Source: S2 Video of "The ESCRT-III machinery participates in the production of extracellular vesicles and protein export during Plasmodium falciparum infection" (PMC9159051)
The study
The authors ask how red blood cells infected with the malaria parasite Plasmodium falciparum produce extracellular vesicles. Part of the work uses purified parasite proteins and giant unilamellar vesicles (GUVs), cell-free lipid membrane models whose lipids mimic the inner leaflet of the red cell membrane.

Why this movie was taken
It is the dye-only control for protein injection experiments. A GUV (POPC:POPS:DSPE-biotin 79:20:1) filled with protein buffer and held on an avidin-coated coverslip is injected through a glass micropipette with free PEG-FITC; no protein is injected. Red: DPPE-rhodamine (0.1 mol%) in the membrane. Green: PEG-FITC, the tracer for the injected solution. The grey background is probably transmitted light (not stated). Single panel, time-lapse confocal. The methods give an injection time of 5.0 s at 150 hPa. The video is accelerated 4.5×; frame interval and scale are not given, and no clock or scale bar is seen in the frames supplied.

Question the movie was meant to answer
What happens to the dye and to the GUV membrane during and after injection of dye without protein?

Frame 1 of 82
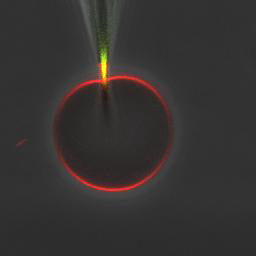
This is a cell-free stand-in for the red cell membrane: one closed bilayer of POPC with about 20% negatively charged POPS, the lipid that gives the inner leaflet its charge. It has no cytoskeleton, proteins or energy source, so its shape depends only on membrane tension, bending stiffness, enclosed volume and the forces applied to it. DSPE-biotin tethers it to the avidin-coated glass. The micropipette should deliver PEG-FITC into the lumen, the side where parasite protein would meet the membrane in an infected cell. With no protein present, the experiment tests what puncture, pressure and added solution do on their own, and whether the bilayer holds the polymer-linked dye.

The vesicle is still intact and unfilled. DPPE-rhodamine traces a smooth, nearly circular, continuous membrane with no buds or internal vesicles, and the lumen has no detectable PEG-FITC. The weaker sides probably reflect dye orientation relative to polarised excitation rather than lipid domains. The pipette indents the membrane where it touches, so the bilayer is yielding to the tip. PEG-FITC is concentrated in the tip, overlapping with rhodamine signal, perhaps from lipid stuck to the glass or bleed-through. A pipette shadow continues over the lumen, but one optical plane cannot show whether the tip has pierced the bilayer or is only pushing it inward.

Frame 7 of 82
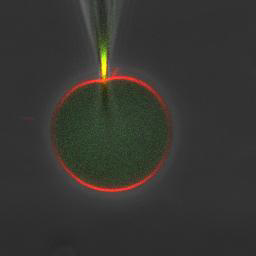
The vesicle is now being loaded: PEG-FITC enters the lumen and stays there. It first appears faintly in frame 4, mostly in the central lumen, then strengthens with each frame until it fills the interior almost evenly, while the surrounding buffer stays dark. This settles the earlier doubt: the tip opening has access to the lumen, though when it broke through is unclear. Pressure-driven flow probably carries the dye inward, with diffusion evening it out.

The bilayer seems to seal well around the glass, since no plume of dye escapes at the puncture. The membrane remains continuous and dimpled at the tip, with little change in size. The lumen is far dimmer than the pipette, consistent with a small injected volume being strongly diluted, which would barely stretch the membrane.

No internal vesicles or buds form. The small mobile rhodamine-labelled structure outside, beside the pipette, is probably loose or glass-attached lipid, since signal was already there before dye entered.

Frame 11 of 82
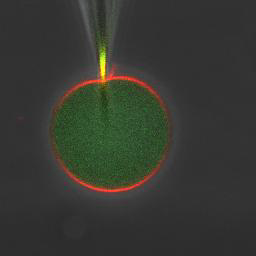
PEG-FITC is still flowing into the vesicle, and the bilayer is holding it. The luminal signal climbs steadily without reaching a plateau, while the buffer outside stays dark, so delivery exceeds any leak. There is no bright jet where the membrane meets the tip, and the dye is only slightly stronger in the centre, so mixing nearly keeps pace with supply. The dark streak running on into the lumen is probably the pipette's own end, out of focus: it stops near the central region where dye first appeared, as expected if the opening lies there.

The vesicle may be starting to widen, by roughly 1% since before injection, which is close to the limit of measurement. Synthetic bilayers tend to rupture at only about 2–4% area strain [PMC8564416], so the added volume must be small or taken up by slack membrane. The dimple persists, and neither buds nor internal vesicles appear: pressure and dye alone are not reshaping this membrane so far.

The rhodamine-labelled structure beside the pipette switches between a compact lump on the membrane and a thin strand near the puncture. It behaves like a flexible piece of lipid moving through the optical plane, tethered to the glass or to the vesicle, rather than a vesicle being shed.

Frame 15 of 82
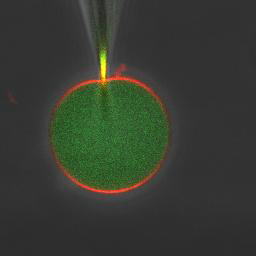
The vesicle is still being filled and is now measurably swelling. Luminal PEG-FITC rises from frame to frame with no plateau, so solution is still entering. The signal reaches the membrane at nearly its central strength, so the whole inner leaflet is exposed to the injectate. In the paired protein injections, co-delivered protein would probably reach it just as broadly, unless it bound lipid first.

The outline is about 2% wider than before injection and its far pole has begun to move away from the pipette. Inflow pushing the membrane outward probably explains this, though a change in focus or flattening against the glass could contribute. The bilayer still seals around the pipette, since the buffer gains no PEG-FITC, and its inner face remains free of buds and vesicles.

The external lipid strand persists, now ending in a knob and meeting the membrane slightly away from the puncture in this plane. Touching the outline does not show where it is anchored, and because it predates filling it is not a response to the dye. Separate rhodamine-labelled lipid wanders in the buffer. The vesicle shifts sideways by a few percent of its diameter as it widens but is not carried off, held by its biotin tethers and probably also the pipette.

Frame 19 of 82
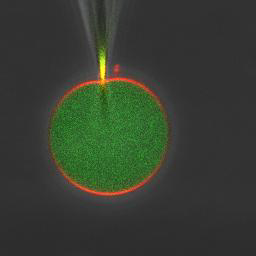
The injection is still raising the tracer concentration inside the vesicle, and the vesicle keeps swelling. Luminal PEG-FITC strengthens further by frame 19 with no clear plateau, though each frame now adds less than early in filling, as expected if some dye is being bleached or lost while more arrives. The outside buffer stays dark, so the bilayer keeps its seal around the glass.

Since before injection the outline has grown by about 3% across and 2% from pole to pole, and its far pole has moved away from the pipette. If the growth were equal in all directions, that would be roughly 7% more volume and 5% more apparent area. Stretch alone would bring a synthetic bilayer to the edge of rupture [rupture at about 2–4% area strain, PMC8564416], so slack probably supplies much of it: thermal undulations, or membrane hidden in the dimple. A change in focus could exaggerate the figure. The membrane stays continuous, still dimpled at the tip, and sends no buds or vesicles into the lumen.

The external lipid fades from the plane, then returns as a compact, two-lobed knob with no visible link to the membrane. A flexible strand seen in cross-section would look like this, so detachment is not shown.

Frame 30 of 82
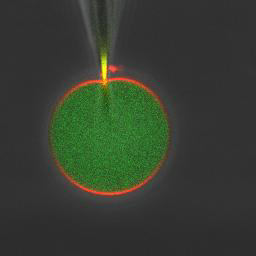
Filling ends and the vesicle's tracer at once begins to fade. Luminal PEG-FITC peaks at frame 23 and then falls steadily, about 2% per frame, losing roughly 14% of its signal by frame 30 while the glass is still in place. The sharp turn from rise to fall fits the end of the pressure pulse. Bleaching of a pool no longer being topped up would give this decline; backflow into the pipette or a slow leak would too, although the buffer outside shows no dye plume. Dilution is unlikely because the vesicle is not growing.

The swelling stops as the filling ends, and the vesicle keeps its enlarged outline, still about 2% larger in both directions than before injection. Growth that stops with the inflow and is then held supports real added volume in a bilayer sealed around the glass. The membrane stays continuous and dimpled at the tip, and its inner face, bathed in well-mixed tracer, forms no buds or vesicles.

The external lipid keeps changing shape and orientation but stays beside the pipette, so it is probably tethered. It now lies against the glass with no visible link to the vesicle, so the pipette is a likely anchor.

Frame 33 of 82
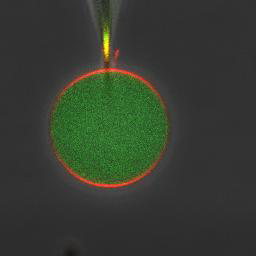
The vesicle is being released from the pipette's push, and its bilayer springs back with most of its load still inside. As the tip retreats over frames 31 to 33, the dimple flattens and then becomes convex, leaving a rounder vesicle. Membrane tension and enclosed volume would restore this shape once the point force is gone, with no cytoskeleton needed.

The whole vesicle also shifts toward the retreating pipette, by about 7% of its diameter, suggesting that membrane still clings to the glass and pulls it, though movement of the field could contribute. The dark, out-of-focus end of the pipette still meets the membrane and overlaps the lumen, so separation is not shown.

The membrane looks continuous at the former puncture and no plume forms outside. Luminal PEG-FITC falls another 6%, the same rate as before the glass moved, so withdrawal has not opened a faster route out. Any hole has therefore probably sealed against the glass or is still plugged. No buds form.

The external lipid becomes a strand pointing toward the membrane and, for the moment, follows the vesicle more than the tip, which leaves its anchor unsettled.

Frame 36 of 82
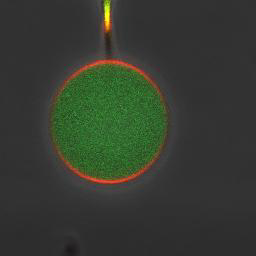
The pipette end is now sliding out from over, or within, the lumen, and the vesicle keeps its membrane and most of its load. The dark terminal segment keeps roughly the same length, about a third of the vesicle's diameter, while it clears the lumen and comes to end at the near pole. It is therefore more likely the rigid glass tip than membrane stretched into a bridge.

The near pole follows the glass more than the far pole does, leaving the vesicle a few percent longer along the pulling axis and slightly narrower. Residual adhesion to the glass probably causes this, although field drift may add to the shift. Both poles nearly hold still over the last step while the glass retreats a little further, suggesting the membrane is slipping free. Contact remains at frame 36.

No gap or PEG-FITC plume appears, so the bilayer is sealing around or behind the tip. Luminal tracer loses about 7% over these three frames, close to the earlier rate, so pulling the glass out causes no sudden escape. No buds form.

The external lipid moves onto the glass and retreats with it, so the pipette looks like its likelier anchor.

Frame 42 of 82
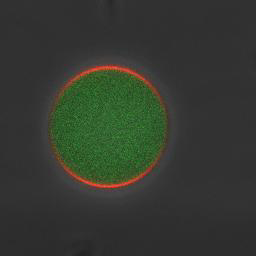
The vesicle is now free of the pipette and has probably resealed with most of its load inside. In frame 37 the near pole is already sliding back as the glass withdraws. By frame 38 clear buffer separates the two, and the tip has nearly left the field by frame 39. Both poles settle back away from the glass within about two frames and then hold still, consistent with adhesion letting go while the biotin tethers keep the vesicle in place. The elongation relaxes too, leaving an outline round to within about 1%, so the stretch came from the pull and was elastic.

The bilayer shows no gap at the puncture, and no PEG-FITC plume appears outside. With the glass gone, a plug no longer explains this: the edge energy of a lipid pore has probably closed the hole. Luminal tracer falls about 11% over the interval, at much the same rate per frame as while the glass was in place. A leak at the wound should have changed when the plug was removed, so bleaching explains the loss better.

The external lipid leaves with the glass, so by now it was stuck to the pipette and was not a bud growing from the vesicle. No buds or internal vesicles form.

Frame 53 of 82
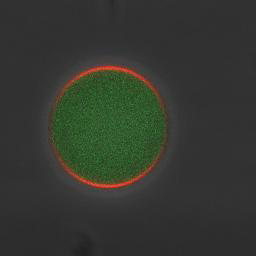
The vesicle sits as a stable, closed container after release while its tracer signal keeps fading. Luminal PEG-FITC loses a further 18% from frame 42 to frame 53, gradually and evenly. Bleaching is the likeliest cause: the sealed lumen holds a finite pool of dye that repeated scanning would deplete, while diffusion evens out the loss. The decline began as soon as filling ended and continues smoothly, slightly slower now, with no step at release, as expected from scanning rather than from the wound. The rim's DPPE-rhodamine stays about as bright, which argues against focus drift, and FITC generally bleaches faster than rhodamine. Dilution by entering water is unlikely because the vesicle does not swell.

A slow leak remains possible, since escaping dye would vanish into the large bath and a dark buffer cannot prove a complete seal. In other charged vesicles, submicroscopic pores can persist after a large pore has closed [PMC8188222]. A large lasting pore would probably empty the lumen much faster.

The bilayer stays smooth and close to round, with no buds or internal vesicles. So far, neither puncture nor dye has triggered delayed remodelling.

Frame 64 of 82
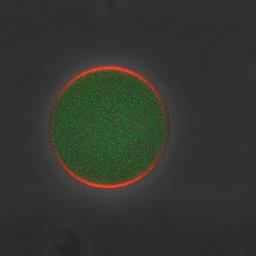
The vesicle remains a stable, closed container, and the only steady change is a further fading of its PEG-FITC, by about 16% from frame 53 to frame 64. The loss is gradual and even, with no step that would suggest a pore suddenly opening, while the DPPE-rhodamine rim stays about as bright. Bleaching of a trapped, well-mixed dye pool still explains this best, but a slow leak would look much the same, because diffusion would even out the lumen in that case too.

The vesicle's size and nearly round shape do not measurably change, so there is no sign of net water movement; the injected solution and outer buffer are probably close to osmotic balance.

The bilayer also shows no delayed budding in this plane. An inward bud would trap outside buffer and appear as a rhodamine-ringed hole in the tracer, whereas an outward bud would carry PEG-FITC with it. Neither appears, so puncture and dye alone are still not enough to remodel this membrane visibly.

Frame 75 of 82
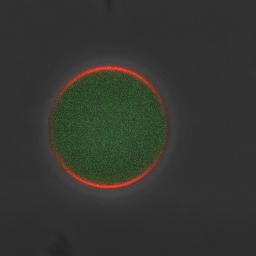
The vesicle stays closed and keeps its shape; the only trend is a further, even fading of luminal PEG-FITC, by about 16% from frame 64 to frame 75. With no sudden drop or rim-to-centre gradient, bleaching of a trapped, well-mixed pool remains the likeliest cause, though a slow leak is still not excluded.

The bilayer's outline does not measurably change, so water balance appears to hold. DPPE-rhodamine stays strongest at the same two poles, several times brighter than along the side walls, long after the pipette has gone. That supports dye orientation over lipid domains, which would probably drift around a fluid POPC/POPS membrane.

The membrane still forms no inward buds, outward buds or free internal vesicles in this plane, which extends the control's negative result: a punctured, dye-loaded bilayer does not visibly remodel on its own.

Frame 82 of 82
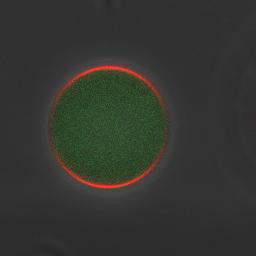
The vesicle ends the movie as it has been since release: a closed, tethered bilayer, now with a weaker tracer signal. From frame 75 to 82 luminal PEG-FITC falls by about another 8%, more than the flicker between frames, so the fading continues, though more slowly than soon after injection. Only about a third of the peak signal remains. The centre looks slightly brighter than the periphery, but it did so before any dye entered; allowing for that background, the tracer is even, as expected of freely diffusing dye.

The DPPE-rhodamine rim stays continuous, with no size change, buds or internal vesicles in this plane. The control's answer is that puncture, pressure and dye load the lumen and briefly deform the membrane, which then probably reseals without visible remodelling. Budding after protein injection under matched conditions would therefore point to the protein, although one vesicle in one plane, followed for a limited time, cannot exclude rare, slow, out-of-plane or sub-resolution vesicles.

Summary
The vesicle is a cell-free POPC/POPS bilayer, so membrane tension, bending stiffness and enclosed volume set its shape. Times are in frames because no interval is given. At frame 1 the pipette dimples the membrane and the lumen holds no PEG-FITC. Dye appears in the central lumen at frame 4, spreads within a few frames and peaks at frame 23. If this rise is the 5.0 s pulse, one frame lasts roughly 0.26 s. The outline grows about 2–3% during filling and then stops, so a small but measurable volume was probably added.

In frames 31–33 the dimple rounds out as the pipette retreats. The near pole follows the glass until about frame 36, and clear buffer separates them by frame 38. The membrane settles back, round to within about 1% and with no gap, so the hole has probably resealed. From then until frame 82 the vesicle keeps its size and rim signal without visible budding. Its tracer fades continuously from frame 23, by 14% before the pipette moves and to about 36% of its peak by the end.

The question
The dye enters the lumen during injection (frames 4–23), mixes almost evenly and remains visible there to frame 82, although it fades. The membrane is dimpled, swells slightly, is pulled briefly toward the retreating pipette (frames 31–36), then returns to a smooth, closed outline. No internal vesicles, inward buds or outward buds appear during injection or afterwards.

The movie answers clearly for visible membrane shape in this vesicle and plane: puncture, pressure and dye do not remodel it. It answers only partly for dye retention, since bleaching and slow leakage look alike. In the study's protein-injection movie, spilled dye outside the vesicle and an open hole at the puncture are both visible, so their absence here carries some weight. Out-of-plane, sub-resolution or slow budding, and variation between vesicles, remain untested; by the frame estimate above, only about 15 s follow the injection. Attributing budding to protein requires matched injections watched for equal times.

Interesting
First, luminal PEG-FITC fades while DPPE-rhodamine stays about as bright. The fade starts when filling ends and passes through pipette withdrawal with no step, slowing only gradually. That favours bleaching over a leak at the wound, but a slow leak elsewhere is possible; in other charged vesicles, submicroscopic pores can outlast a large one [PMC8188222]. Confidence is high in the fading, moderate in the cause. Fewer scans over the same time, plus unpunctured vesicles preloaded with dye, would separate them.

Second, a flexible, rhodamine-labelled lipid structure stays near the puncture from the start and leaves with the glass. It could be membrane stuck to the pipette, so lipid outside a vesicle need not mean budding. Its departure is clear; its origin is uncertain. Imaging pipettes before contact, with z-stacks and passivated glass, would test this.

Third, the bilayer absorbs the dimple, added fluid and pull without visible rupture. Equal growth in all directions would mean about 5% more apparent area, whereas synthetic bilayers tend to rupture at 2–4% strain [PMC8564416], so slack membrane probably supplied much of it. Confidence is moderate, since one plane gives no true volume. Injecting vesicles at aspiration-controlled tensions would test whether slack sets tolerance. This matters because tension suppresses internal vesicle formation by other ESCRT-III proteins in vitro [PMC6503128], so protein and control vesicles should be matched for it.

